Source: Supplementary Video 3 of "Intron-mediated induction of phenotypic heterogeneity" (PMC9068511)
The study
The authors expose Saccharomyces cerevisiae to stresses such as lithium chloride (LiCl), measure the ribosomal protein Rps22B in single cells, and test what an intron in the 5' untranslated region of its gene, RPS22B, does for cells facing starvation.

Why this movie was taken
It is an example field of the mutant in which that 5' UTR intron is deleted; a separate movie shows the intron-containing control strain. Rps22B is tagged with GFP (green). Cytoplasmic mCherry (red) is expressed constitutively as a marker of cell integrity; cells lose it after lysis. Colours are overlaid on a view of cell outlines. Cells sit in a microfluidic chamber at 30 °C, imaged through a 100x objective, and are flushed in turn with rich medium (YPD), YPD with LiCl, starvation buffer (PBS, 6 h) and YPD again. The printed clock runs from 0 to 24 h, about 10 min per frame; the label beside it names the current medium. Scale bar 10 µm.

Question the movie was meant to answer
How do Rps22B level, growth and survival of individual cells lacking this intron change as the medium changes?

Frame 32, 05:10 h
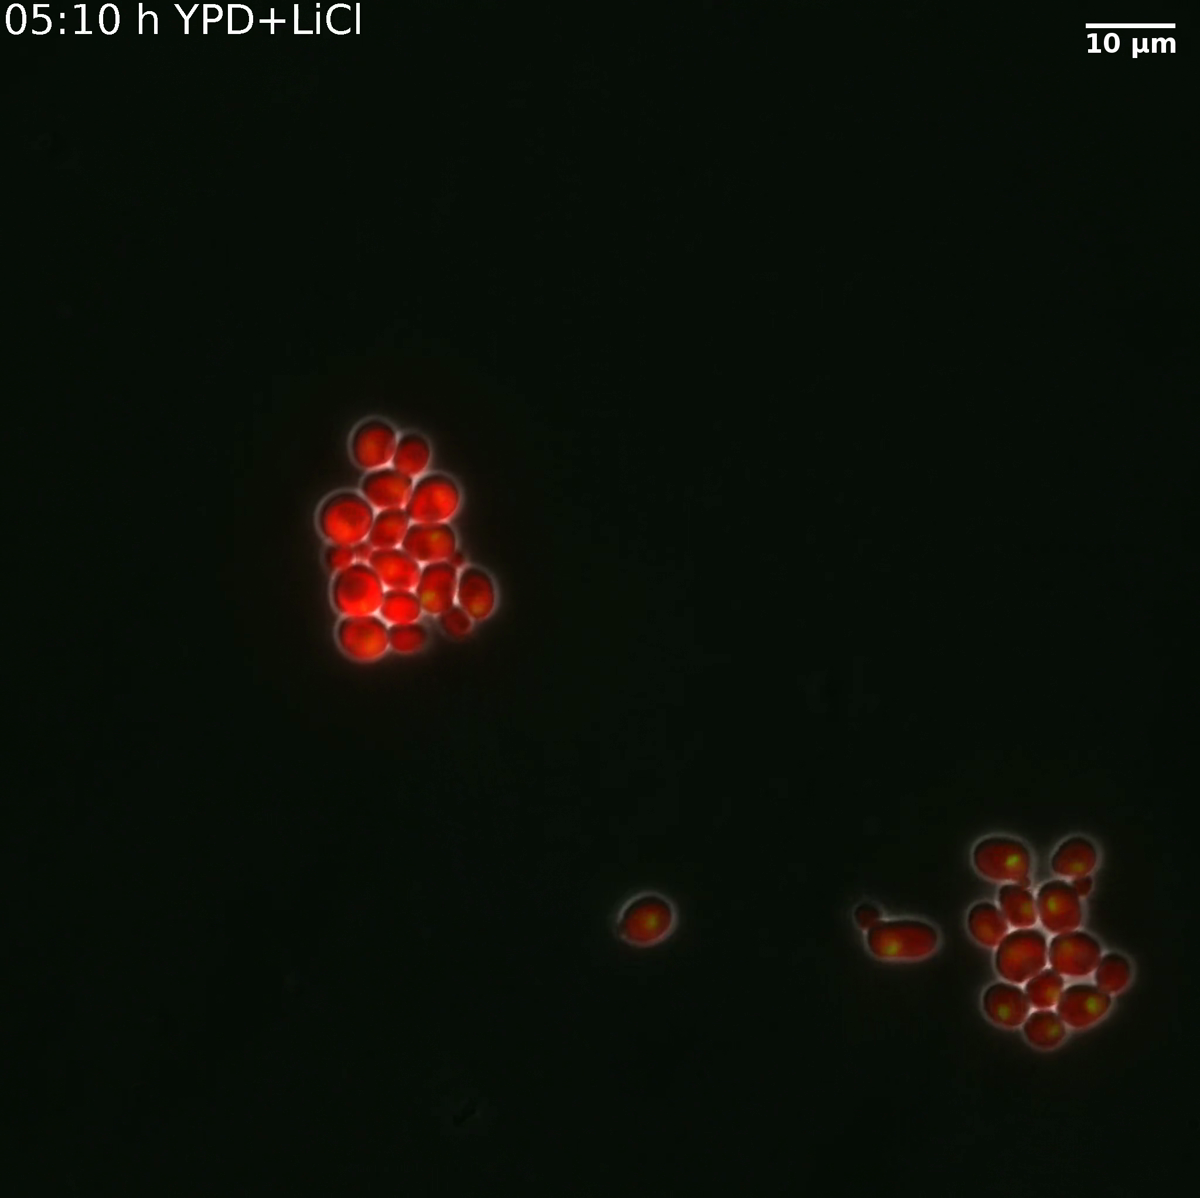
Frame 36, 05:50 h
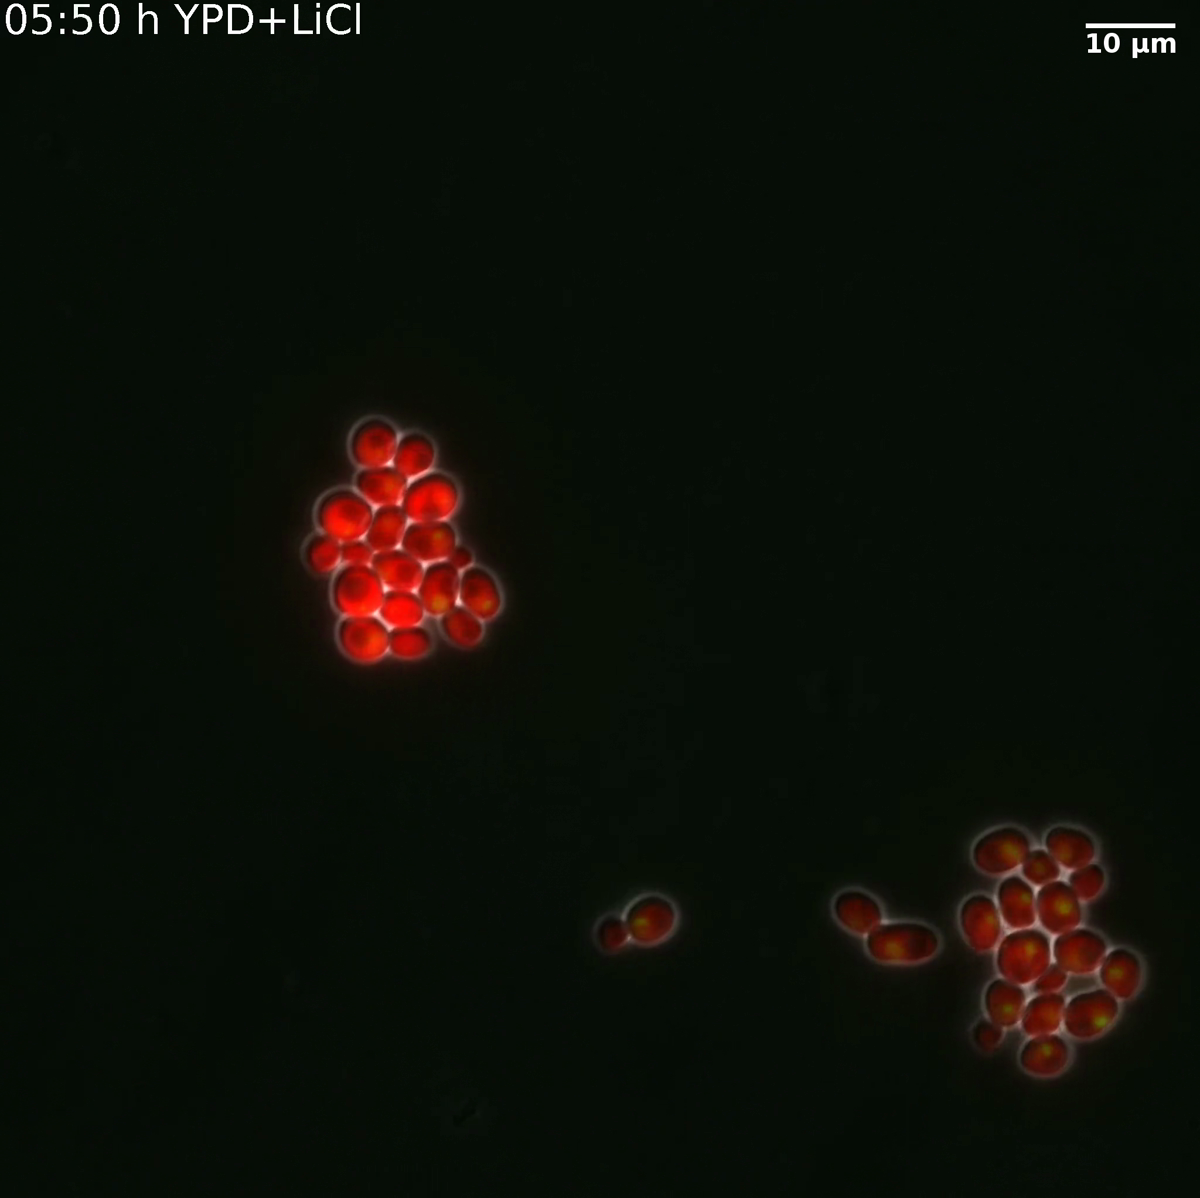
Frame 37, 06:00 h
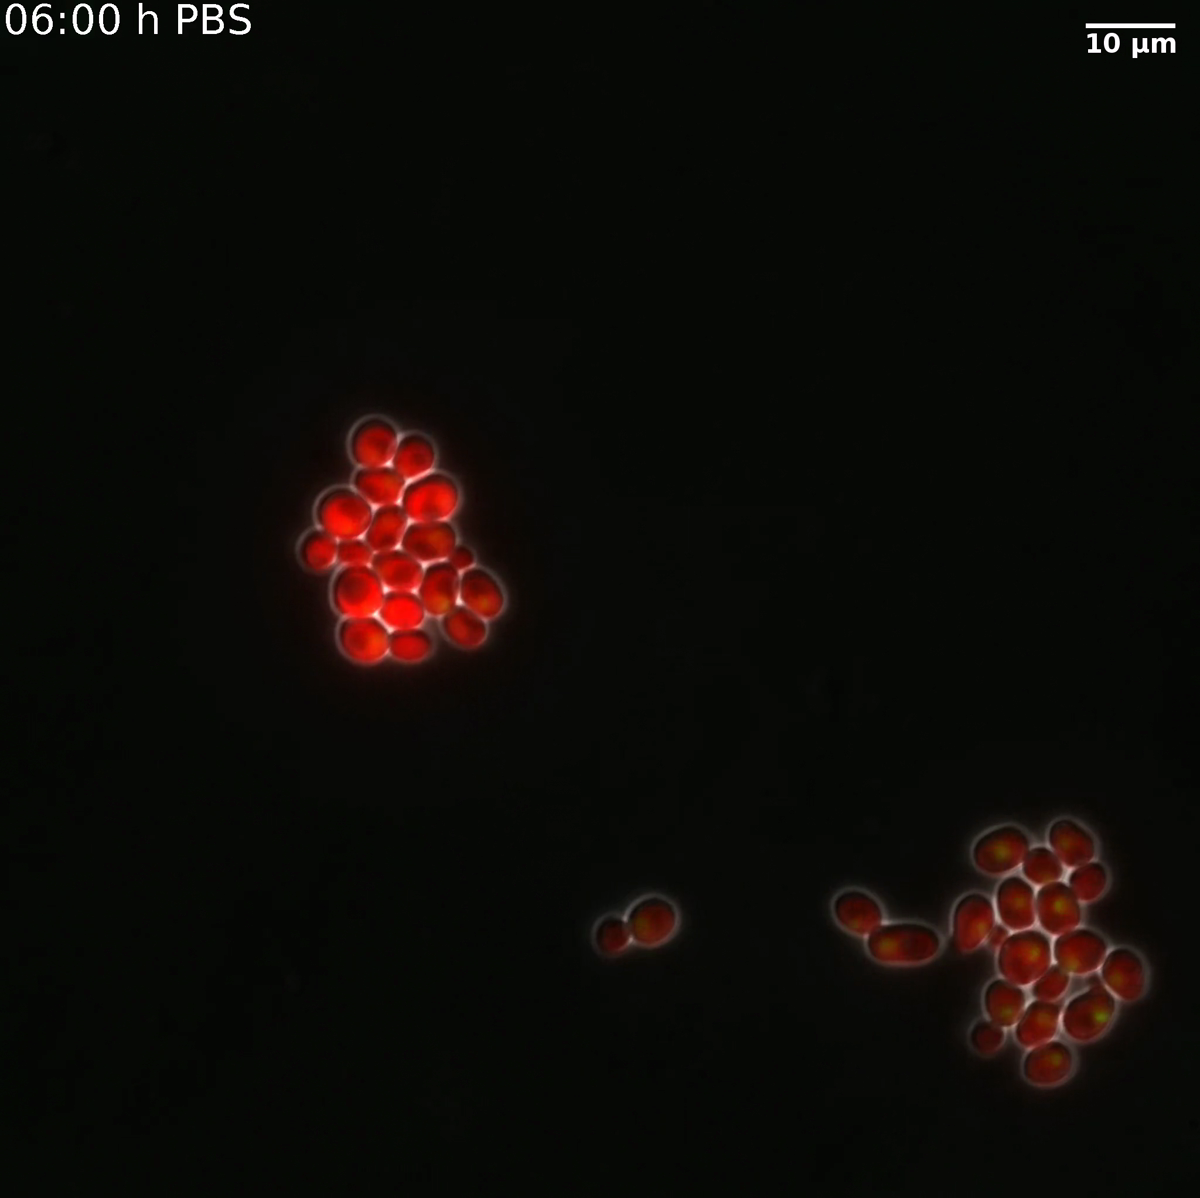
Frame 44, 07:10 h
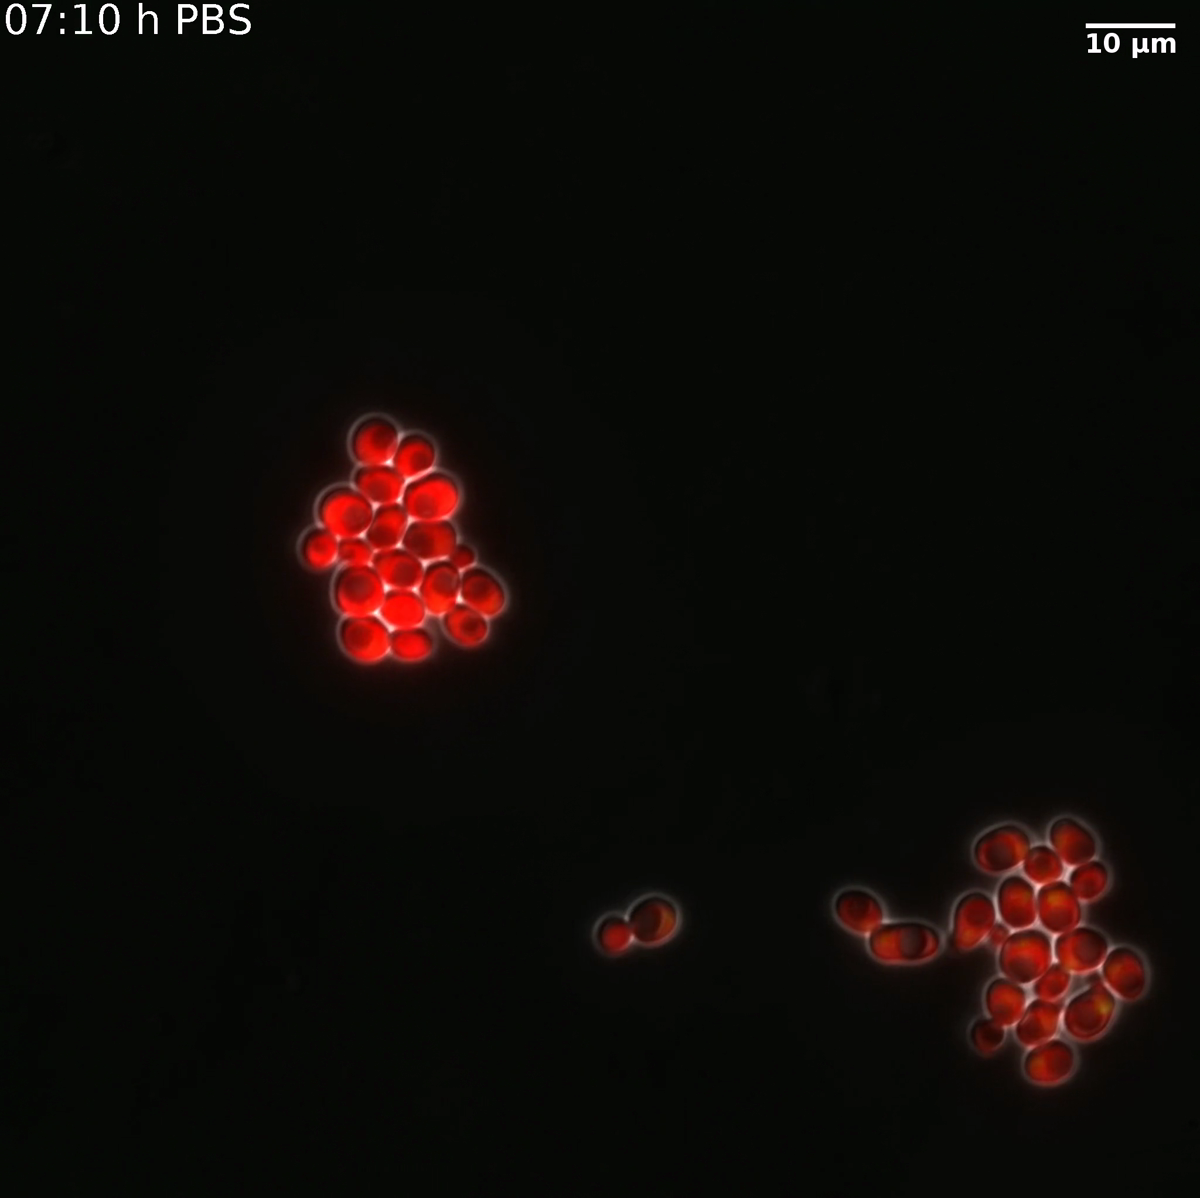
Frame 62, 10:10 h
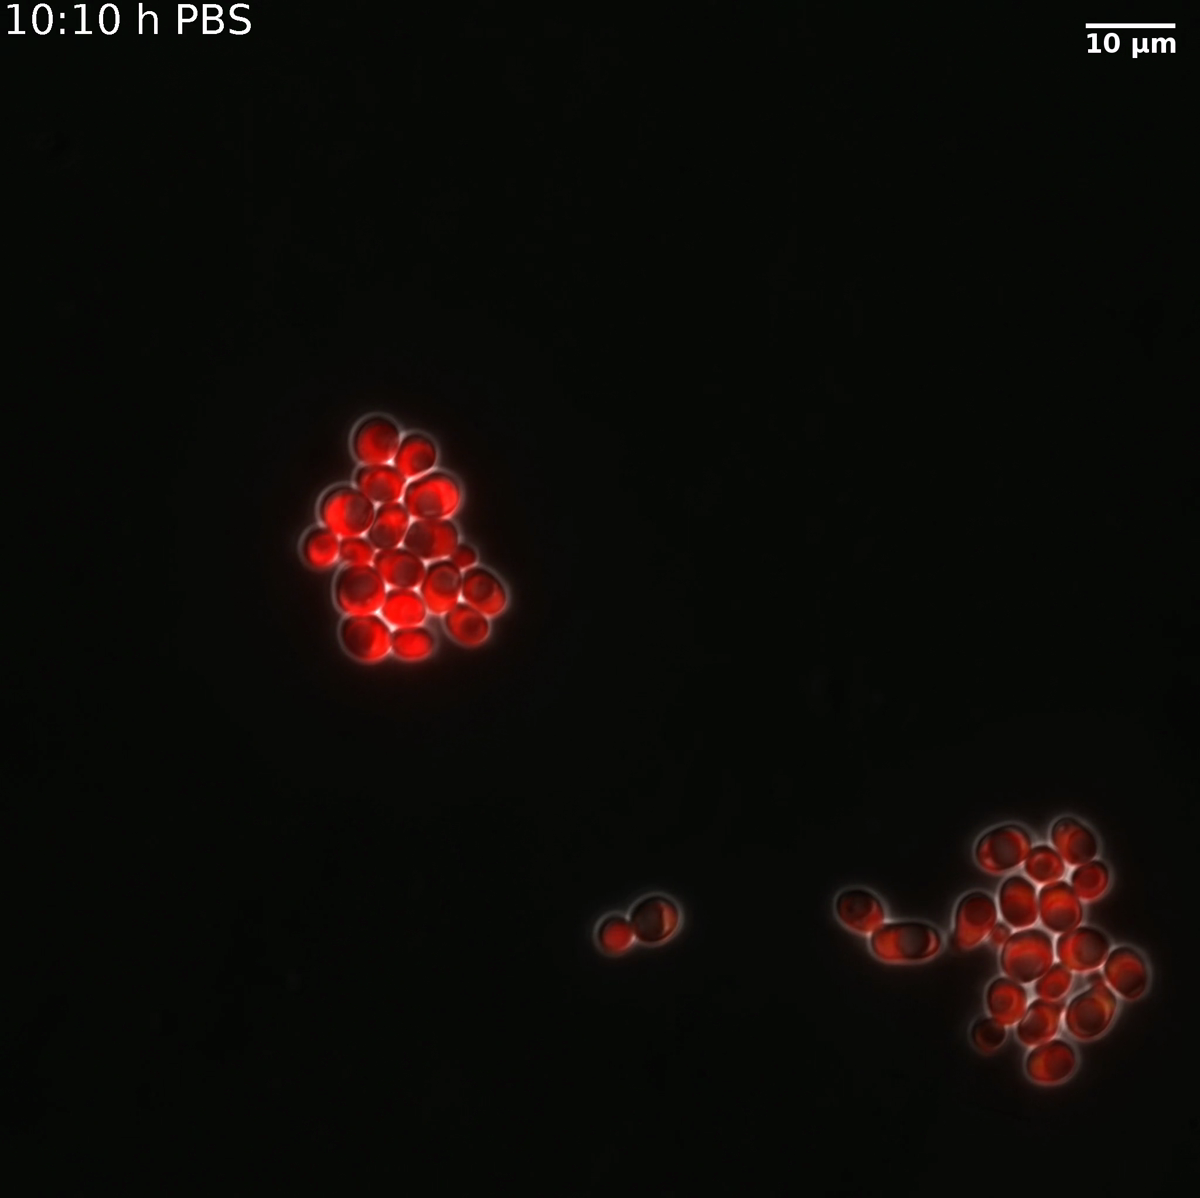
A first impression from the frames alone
Some cells that kept the clearest Rps22B-GFP patch late in LiCl and into PBS are among the early deaths. Seen: around 05:10-06:00 the upper group's clearest patches lie in a few cells at its lower outer side; one of these is the first in that group to empty after refeeding (mostly empty by 12:20-12:30). In the lower group a patch persists into PBS (about 07:10-07:30) in the outer far side, a region that empties early, and a cell near the opposite margin with a clear patch at 06:00 is empty by 12:50. Inference: within this single mutant field, failure to switch off ribosome production could mark cells headed for lysis, which is the study's idea at single-cell level. It is not a rule: a neighbour with a patch in the upper group stays intact to the end, as does the lowest cell of the lower group. Patches also look stronger in the overlay where mCherry is dim.

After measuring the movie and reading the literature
Bright Rps22B spots do not demonstrably predict death
In one field of yeast lacking the RPS22B leader intron, some cells with the brightest ribosomal-protein spot before starvation did burst early, but among 39 cells spot brightness did not measurably separate the 18 that burst from the 21 that did not, in line with the paper's own larger graph.

The paper reports that intron-containing yeast rich in the ribosomal protein Rps22B lyse more often after long starvation. The first reader noticed that in the intron-deleted mutant, too, some cells with the clearest Rps22B-GFP patch died early, and asked whether failing to switch off ribosome production marks doomed cells.

The limits come first. Only the compressed colour overlay was available, not raw GFP. The same all-cell test also finds nothing in Video 1, an intron-containing field where the paper reports an association; only its larger cells show one, after a size cut chosen on seeing the data. An adjusted model was too imprecise to use, and cell age was not tracked.

The sightings themselves hold, 5 of 5. The brightest upper cell is the first of its group to empty. The brightest lower cell keeps its patch beyond an hour in PBS and empties after refeeding, and the cell at the opposite margin is empty by 12:50. The two named exceptions stay intact.

They do not add up to a rule. Of 39 cells, 18 lysed. Patch brightness separated lysed from surviving cells with an area under the curve of 0.54 overall and 0.47 when compared only within families (p 0.83, interval 0.27 to 0.68). It had no relation to when cells died. Half of the lysed cells had weak patches, including the first to empty, and the second brightest cell survived. Changing the lysis threshold or time did not help.

Some numbers lean the other way. Seven of the eight brightest cells died, though the next seven all lived. Mean GFP in larger cells gave 0.72 (p 0.05) pooled, falling to 0.66 (p 0.21) within families. Part of the pooled trend is a group difference: the lower group has brighter patches, dimmer mCherry and more death (14 of 21 with the isolated pair, against 4 of 18). The field had good power for a strong effect (85%) but poor power for a moderate one (20-30%).

The paper makes this test with more cells. Extended Data Fig. 7 shows this field and plots 262 mutant cells: 32% of high and 24% of low cells died, p = 0.17 (read off the figure). The text says the deletion partly uncouples death from Rps22B level, and the review file discusses it. Extended Data Fig. 8 shows the mutant's poorer survival only as a population.

Verdict: sightings confirmed; prediction not supported in this field, with a weak effect not excluded; already answered in the source. Why particular cells lysed is untested.

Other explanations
1. A weak Rps22B effect persists in the mutant. For: 7 of the top 8 patches died; mean GFP in large cells, pooled AUC 0.72, p 0.05, and 0.66, p 0.21 within families; the paper's 32 vs 24%. Against: ranks 9-15 all lived; 6 of the 8 come from the high-mortality lower group or pair; cut chosen after looking. About 30%; this field cannot exclude it.

2. Display or mCherry artefact makes patches look stronger where red is dim. For: lower group has dim red and vivid yellow. Against as a full account: patches remain in green minus blue and are not significantly correlated with mCherry within families (rho 0.10 and 0.30). About 10% as the main cause.

3. Family or local condition shapes death (may coexist with the main account). For: 4/18 vs 14/21 dead, Fisher p 0.01; 71% of 63 neighbour pairs agree vs 59% expected within families, p 0.02. Against: post hoc, pairs not independent, two main groups plus one pair, pedigrees not traced; touching cells L1 and L2 had opposite fates. As a contributor about 40%; cause untested.

4. Small cells dilute a real effect (patch vs area rho 0.64; 5 of 10 small cells died). For: the size cut changes the result in Video 1. Against: in the mutant's 29 large cells AUC is still 0.54 within families, though with only 66% power. About 15%.

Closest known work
PMC9068511 (source, opened) is the nearest. Same: pre-starvation Rps22B-GFP vs lysis in single cells, same strain and field. Differs: whole-cell level and an endpoint, not patch or death time. Left as new: only that in this field patch strength and its retention in PBS did not rank death time, a null result from 39 cells.

PMC9678356 (opened at passages): single yeast cells in salt stress; stronger activation of Dot6, repressor of ribosome-biogenesis genes, goes with better growth recovery. Shares the idea, differs in stress, marker and outcome.

Not opened, search abstract only: PMC13308603 (ribosomal-protein heterogeneity in starved Salmonella); PMC3315480 and PMC5755908 (yeast RP intron deletions and expression).

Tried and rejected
- Automatic segmentation merged cells; seeded watershed used instead. T11's outline failed, so a disk was used.
- Integrated GFP, patch/red ratio and retention in PBS: none predicts lysis within families.
- Fixed 0.4 mCherry threshold flagged T6, T9, T15 and T18 late through dimming; reset to intact by eye.
- T4 emptied after frame 114; counted as surviving at frame 107. L4, a tiny bud of uncertain fate, counted as dead.
- Video 1 as positive control: fails with all cells, works only in larger cells.
- An earlier one-sided power figure (about 90%) is replaced by two-sided 85% for all cells and 66% for large cells.
- Large, mostly mCherry-negative cells in Video 4 excluded: they grow, so lack of red alone is not lysis.
- Scoring was by one unblinded reader.

